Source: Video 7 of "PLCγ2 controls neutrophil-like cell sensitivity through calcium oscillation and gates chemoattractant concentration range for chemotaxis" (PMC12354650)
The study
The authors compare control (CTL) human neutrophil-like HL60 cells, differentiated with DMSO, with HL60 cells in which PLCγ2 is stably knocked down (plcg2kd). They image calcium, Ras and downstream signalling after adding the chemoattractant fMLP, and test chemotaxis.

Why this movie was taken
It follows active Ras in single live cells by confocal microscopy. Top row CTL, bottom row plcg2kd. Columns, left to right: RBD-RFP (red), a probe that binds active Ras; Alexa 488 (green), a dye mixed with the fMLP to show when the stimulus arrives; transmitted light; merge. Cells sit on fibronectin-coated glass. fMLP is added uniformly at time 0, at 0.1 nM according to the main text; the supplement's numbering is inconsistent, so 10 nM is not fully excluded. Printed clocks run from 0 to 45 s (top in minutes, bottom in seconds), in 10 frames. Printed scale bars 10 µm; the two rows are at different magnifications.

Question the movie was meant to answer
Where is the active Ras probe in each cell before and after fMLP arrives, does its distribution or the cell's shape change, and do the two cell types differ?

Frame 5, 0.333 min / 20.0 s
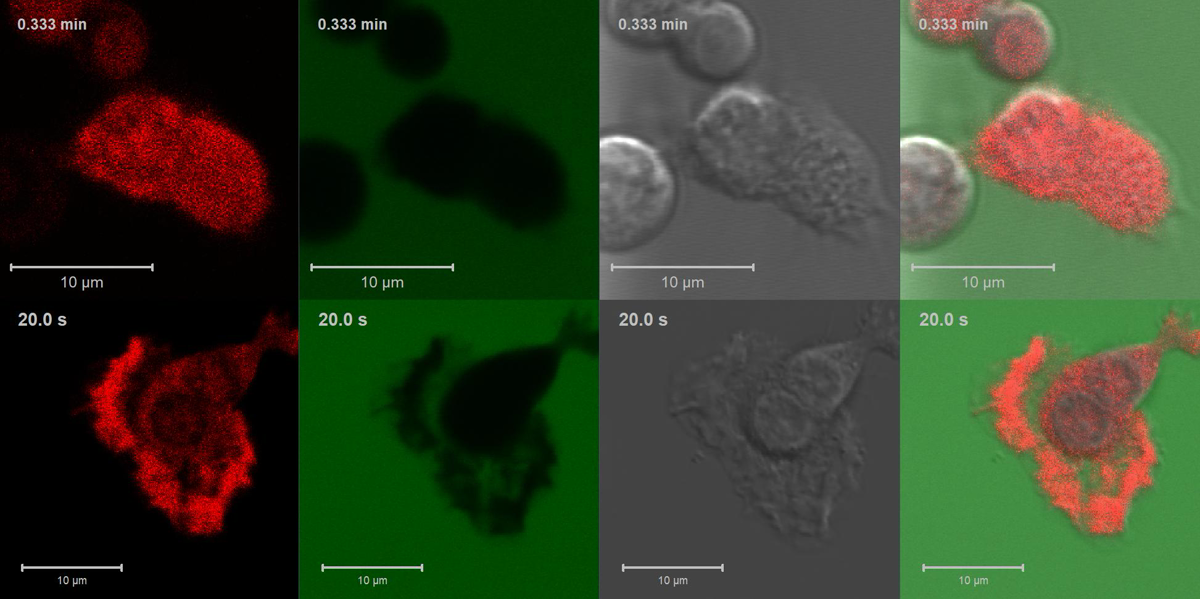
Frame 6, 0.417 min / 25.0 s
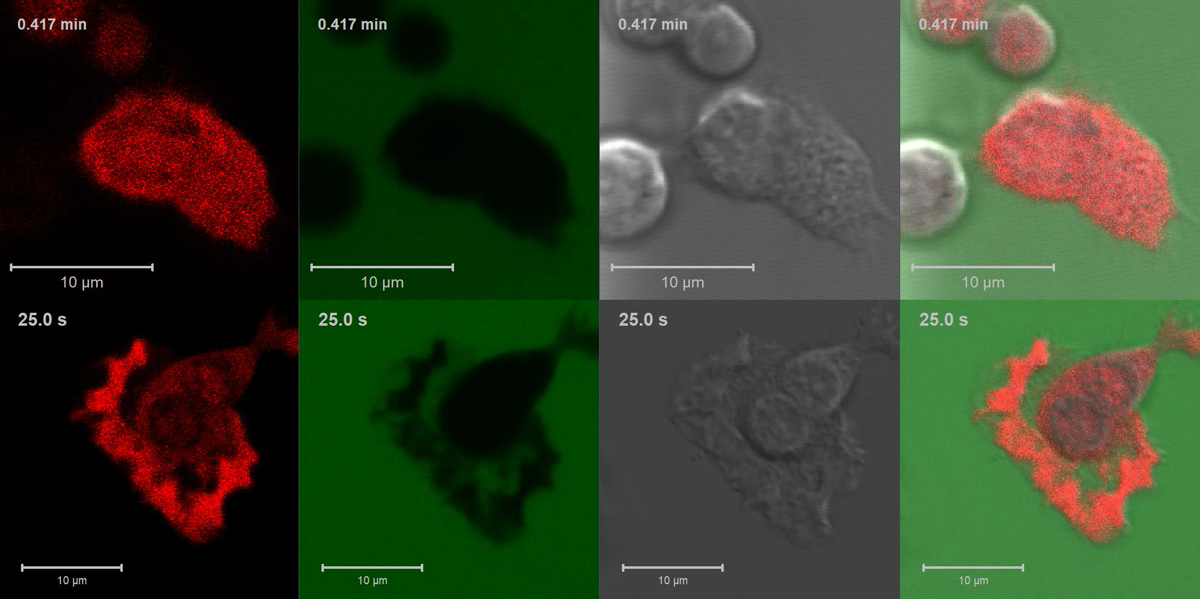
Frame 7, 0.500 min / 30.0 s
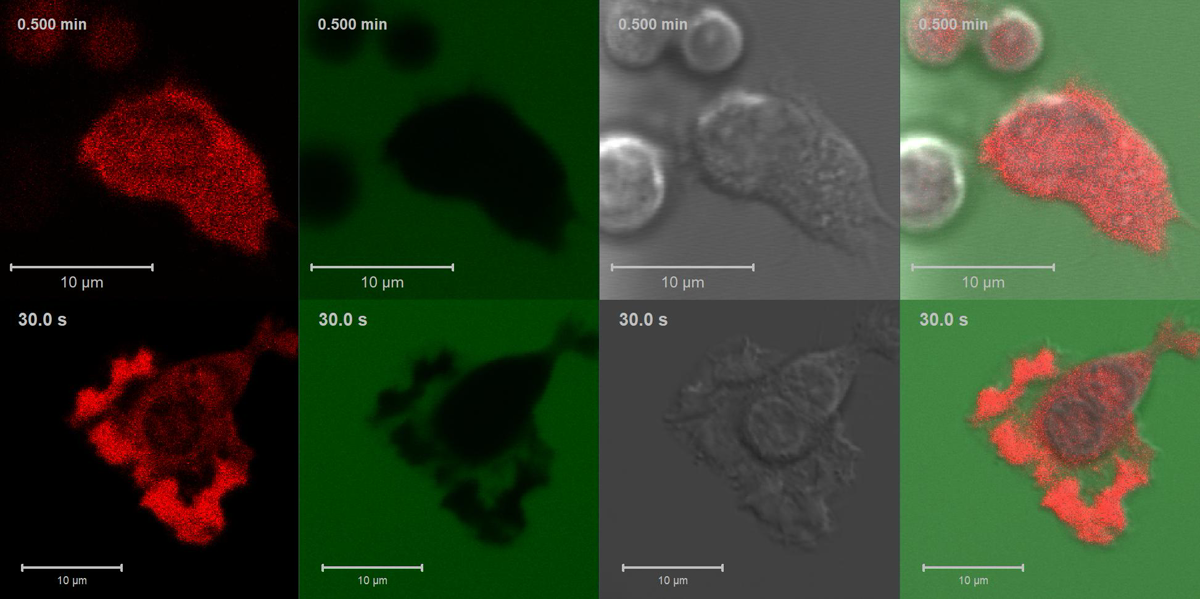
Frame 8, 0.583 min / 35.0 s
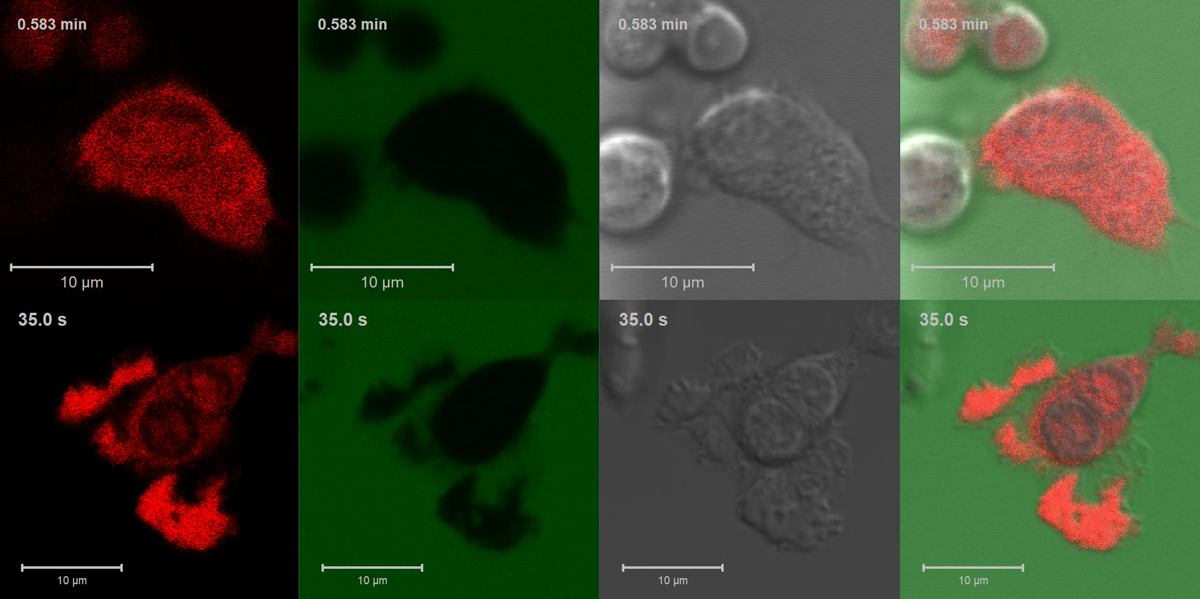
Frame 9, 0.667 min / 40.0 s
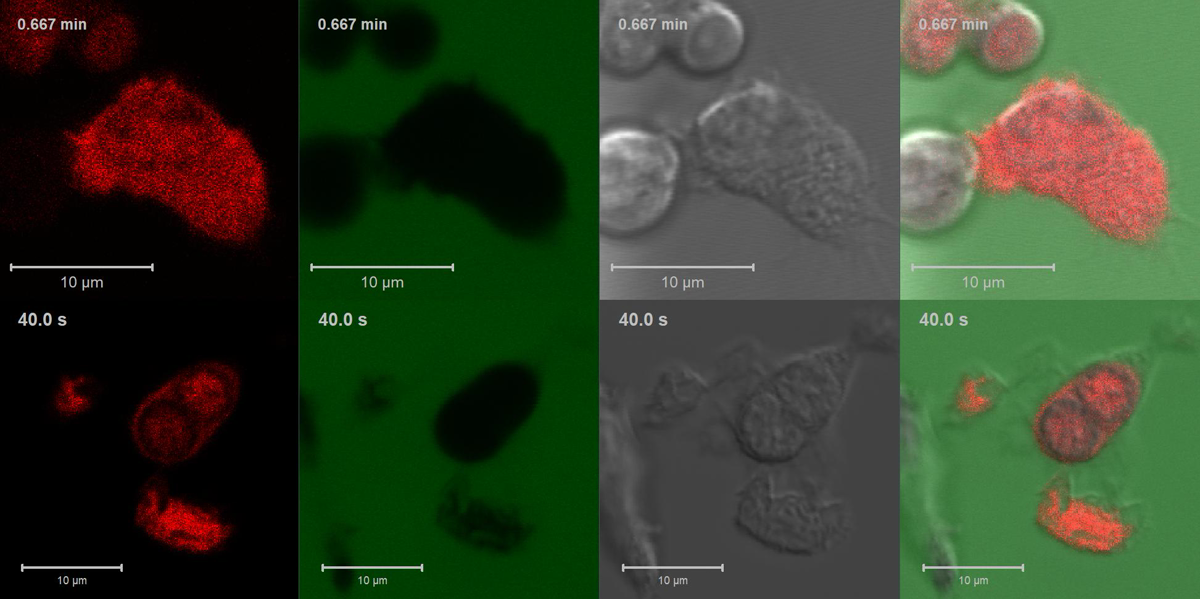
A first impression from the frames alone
One Ras-active arc resolves into two separate pads under spatially even stimulus. Seen: a nearly continuous arc at 20 s is notched at 25 s, interrupted at 30 s, and ends as two widely separated bright pads at 45 s, with sheet between them withdrawn. The pads' outer edges advance. Known: excitable Ras–PI3K–actin networks can break into competing patches. Inference: without PLCγ2, global inhibition may be too weak to select one front, so two coexist. Total recruitment hides this defect in spatial selection, which could contribute to poor direction finding.

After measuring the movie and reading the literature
Two Ras-bright pads separate in one cell
In one PLCγ2-knockdown cell (1 of the 2 filmed with the active-Ras probe), two bright lobes briefly joined and then ended 45 s after a uniform stimulus as two pads about 17.6 µm apart; control cells in other clips can also carry more than one front, so nothing ties the split to losing PLCγ2.

What could not be tested comes first. The movie has one knockdown cell, one plane, 5 s sampling and no actin or membrane marker. There is no volume imaging, rescue, or matched responding control, so cause and any role of PLCγ2 are untested.

What is seen: at 45 s this cell carries two Ras-bright pads, 37 and 20 µm², centres 17.6 µm apart, about four times the body level. Dye exclusion and DIC show the same shapes. But the cell did not begin with one arc. DIC has two ruffling lobes at 10 s and a strict mask gives two patches at 15 s. These join around 20-25 s, form three pieces at 30-35 s, and end as two.

The favoured reading is lamella remodelling: the sheet between two lobes retracts. At 130-140 degrees, Ras signal and excluded volume drop together by 35 s. One measurement goes the other way: at 160-170 degrees, Ras signal falls between 25 and 45 s while excluded volume does not. Movement of the body edge into that sector may explain it, but patches dimming before the sheet withdraws remains possible. I therefore put the retraction reading at about 65%.

The selection-defect reading is not supported. The counts are tiny: the clean split is in 1 of 2 knockdown and 0 of 2 control RBD cells, which leans weakly towards it. Yet the other knockdown cell formed two lobes and later favoured one front. A control RBD cell carried two bright sites and then paired side pads, and a control cell in Video 5 formed a two-lobed front, though the notch later became shallower and the probe was not Ras. The control in the present movie barely responds. The paper reports better directed migration of knockdown cells at 0.1 nM and similar migration at 100 nM; impaired migration is cited only for saturating dose.

The source's Fig. 3C shows this cell with both pads arrowed, described as 'expanding protrusion sites', with no count or discussion of splitting found in the text or DataSheet1. Splitting into competing fronts is known in wild-type HL60 cells, and active protrusion in RasGAP-deficient neutrophils.

Conclusion: one real but ordinary-looking split, in a cell already shown in the paper. Whether PLCγ2 loss raises the number of fronts needs counts in many matched, responding cells over several minutes.

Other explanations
1. Knockdown-specific failure to select one front (weak global inhibition): about 8%. For: 1 of 2 knockdown and 0 of 2 control RBD cells show the clean split; two pads persist to the last frame; paper reports reduced RasGAP recruitment. Against: the clip ends at 45 s; the other knockdown cell later favours one front (1 of 1 longer clip); control cells can carry more than one front; paper finds better directed migration at 0.1 nM and similar at 100 nM. The impaired chemotaxis it cites is at saturating dose.
2. Higher Ras/actin gain gives broader lamellae and more patches, without a selection defect: about 15%. For: larger, longer RBD translocation (Fig. 3D). Against: no front counts exist; S7 control hardly responds; S6 control is clipped (about 1.5-12% of cell pixels) so ratios are not comparable.
3. Excitable Ras patches break up first and the sheet follows: about 10%, gene-independent. For: the 160-170 deg measurement and the dim inner sheet of the left pad. Against: at 130-140 deg Ras and volume fall together; body movement confounds the other sector.
4. Continuous band out of plane: about 2% at 35 and 45 s, because DIC and dye show the gap. Focus does explain the 40 s frame.
Also: membrane folding may add to pad brightness; no membrane marker here. It cannot be excluded as a contribution, though pads are about four times the thick body.

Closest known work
Nearest opened: PMC10150694 (passages): wild-type HL60 leading edges split into two competing fronts, one then retracts. Same kind of event; there the split is imposed by a channel obstacle and Cdc42/myosin are imaged, here it is on open fibronectin and the probe is active Ras. What is left as new is only one unimposed example with a Ras probe in a knockdown cell, and that cell is already in the source figure.
PMC12354650 (source; opened): same cell, pads arrowed, splitting not discussed.
PMC10553818 (opened, passages): front competition and local inhibition in HL60; Cdc42-null fronts 'frequently split'.
PMC9630474 (opened, passages): RasGAP-deficient capri-kd cells 'spread faster' with 'very active protrusion formation'; no split described in passages read.
PMC11496829 (opened, passages): multiple simultaneous Ras-GTP domains in Dictyostelium with RasG plus fendiline.
Abstract only: PMC11795228 (multiple pseudopods after RhoA or Cdc42 depletion); PMC12088397, PMC2729408 (pseudopod splitting).

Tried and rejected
Clipping and noise as causes in this cell: rejected (red, dye and DIC agree). Frame 9 as evidence of a smaller pad: rejected, focus change. Patch counts as a control-knockdown statistic: rejected, threshold-dependent with different gain, zoom and clipping. Videos 9 and 11 as front counts: rejected, plane and membrane folds dominate. Video 12: too coarse. Angular profiles at 10 and 40 s not used, focus.

